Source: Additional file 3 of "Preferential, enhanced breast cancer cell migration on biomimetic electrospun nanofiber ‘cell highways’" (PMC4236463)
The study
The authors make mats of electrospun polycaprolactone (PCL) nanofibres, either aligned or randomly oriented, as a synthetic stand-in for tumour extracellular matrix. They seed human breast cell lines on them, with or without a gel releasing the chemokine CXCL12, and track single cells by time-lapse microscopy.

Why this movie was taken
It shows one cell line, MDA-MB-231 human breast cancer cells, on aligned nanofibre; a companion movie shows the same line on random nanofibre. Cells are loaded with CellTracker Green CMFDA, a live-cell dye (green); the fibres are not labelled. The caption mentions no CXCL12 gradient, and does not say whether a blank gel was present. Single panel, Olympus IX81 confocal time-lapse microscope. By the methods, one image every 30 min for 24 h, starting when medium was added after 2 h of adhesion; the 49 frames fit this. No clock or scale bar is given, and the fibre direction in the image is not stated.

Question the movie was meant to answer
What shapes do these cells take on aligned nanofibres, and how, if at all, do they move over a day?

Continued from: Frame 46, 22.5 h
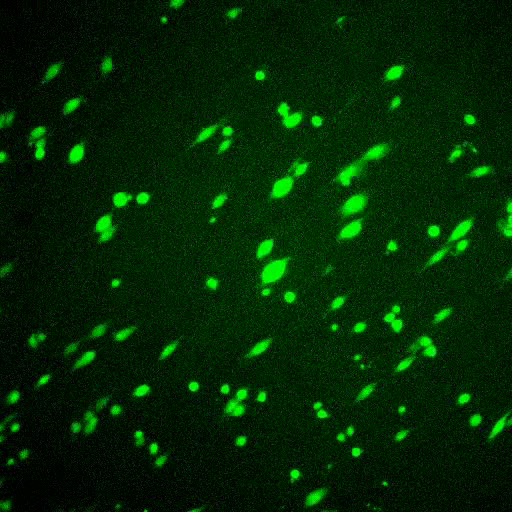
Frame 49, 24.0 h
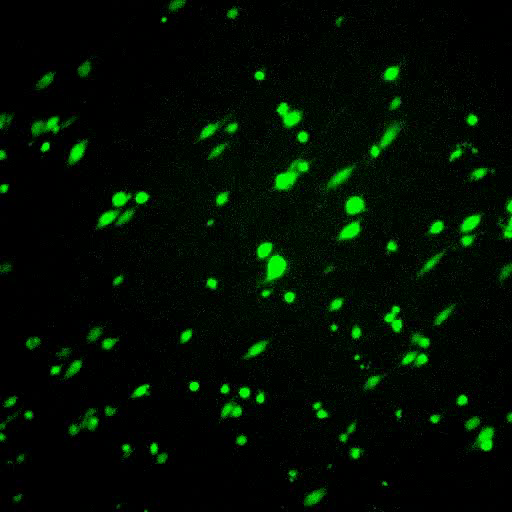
The cells end the day still shuttling along the fibre axis without a shared heading. The bridged spindles give the clearest exchange: they overlap lengthwise at 23.0 h, then part by 23.5 h, one obliquely upward and the other toward the lower left, so they had not fused. The small round cell that has sat against the lower spindle since 14.0 h ends at the lower tip of the upper one at 24.0 h. This favours the two spindles sliding past each other, the former lower one still carrying its companion, although the round cell could have changed partners.

The upper-left cells persist toward the lower left, and one joins the group below. Lower down, the spindle left of centre goes the opposite way by more than a body length and rounds within 30 min, probably by rear release. In the left group, a trio member and the spindle that reached it lie parallel on the axis by 24.0 h, real realignment in this darker image. The beaded cell at upper right stays in pieces and does not recover.

The giant regrows its lower taper and ends undivided, so its polarity stays responsive, but fusion, failed cytokinesis and overlap remain unresolved. Over 24 h, the fibres set shape and axis more reliably than heading.

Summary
MDA-MB-231 cells on aligned PCL nanofibres behaved as single crawlers confined largely to one axis, probably the fibre direction. Many were already short ovals or spindles along it at 0 h, and many lengthened by 3 h. In other work, this line aligns, becomes spindle-shaped and migrates on aligned electrospun fibres (PMC11699613); this dye shows only that outcome, not the adhesions or actin behind it. Cells extended processes, followed with the body and pulled in the rear, then often rounded, paused or reversed. Some persisted for an hour or more, as at 21.0-22.5 h, but headings stayed evenly mixed.

Division interrupted this cycle. One cell rounded at 3.5 h, split by 4.0 h and gave two axial spindles by 5.0-6.0 h; several others divided at 3.0-5.5 h, and more around 8.0-9.5 h, 12.0 h and 16.5 h. Other cells rounded and re-elongated undivided (19.5-20.0 h), so rounding alone does not mean mitosis. Contacts formed and broke throughout, and cells that merged outlines and parted can mimic division. At 24.0 h spindles still shared the axis, among many round cells.

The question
Shape is clear: spindles, tapered ovals and round cells coexist, and elongated cells keep one oblique axis from 0.0 to 24.0 h (about nine in ten lie within 30 degrees of it). Automatic tracking agrees that movement follows that axis: typical displacement per 30 min is about 2.5 times larger along it than across it, with half of the larger steps in each direction. Successive larger steps reverse almost half the time, so net travel is small, with a median of little more than one body length for cells followed 12 h or longer. The fastest clear steps are about two body lengths in 30 min (17.5-18.0 and 21.5-22.0 h).

The random-fibre companion movie, measured the same way, shows almost no common cell axis or movement axis and smaller steps, which supports fibre guidance as the cause. The fibres are still unlabelled, there is no scale bar, and linking at 30 min sampling may miss or confuse cells, so I give no absolute speeds.

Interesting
1. About a third of the cells followed for 12 h or longer stay almost in place while neighbours crawl. Many are small and round, such as the one near the top centre, there from 0.0 h, but a few are axial spindles. They could be quiescent, poorly attached, trapped or dying. I am confident they barely move, not why. Viability, cell-cycle and adhesion markers with fibre imaging would test this; guidance in this line is reported to weaken in S/G2 (PMC5997297).

2. The giant central cell rounds by 7.0 h, seems to divide by 10.5 h, then forms one large outline by 11.5 h that remains to 24.0 h, still changing its taper. Its outline is about as large as the two apparent daughters together. It could be polyploid after failed cytokinesis or fusion; overlap is possible. Confidence is low. Nuclear and membrane labels with z-stacks would decide.

3. Some daughters realign within about an hour (4.0-6.0 h), whereas other cells stay round or off-axis while touching. Daughters may re-read the fibres, or retain old adhesions as a memory, with contact delaying them. Confidence is moderate for realignment, low for the cause. Labelled adhesions and faster imaging would test this.

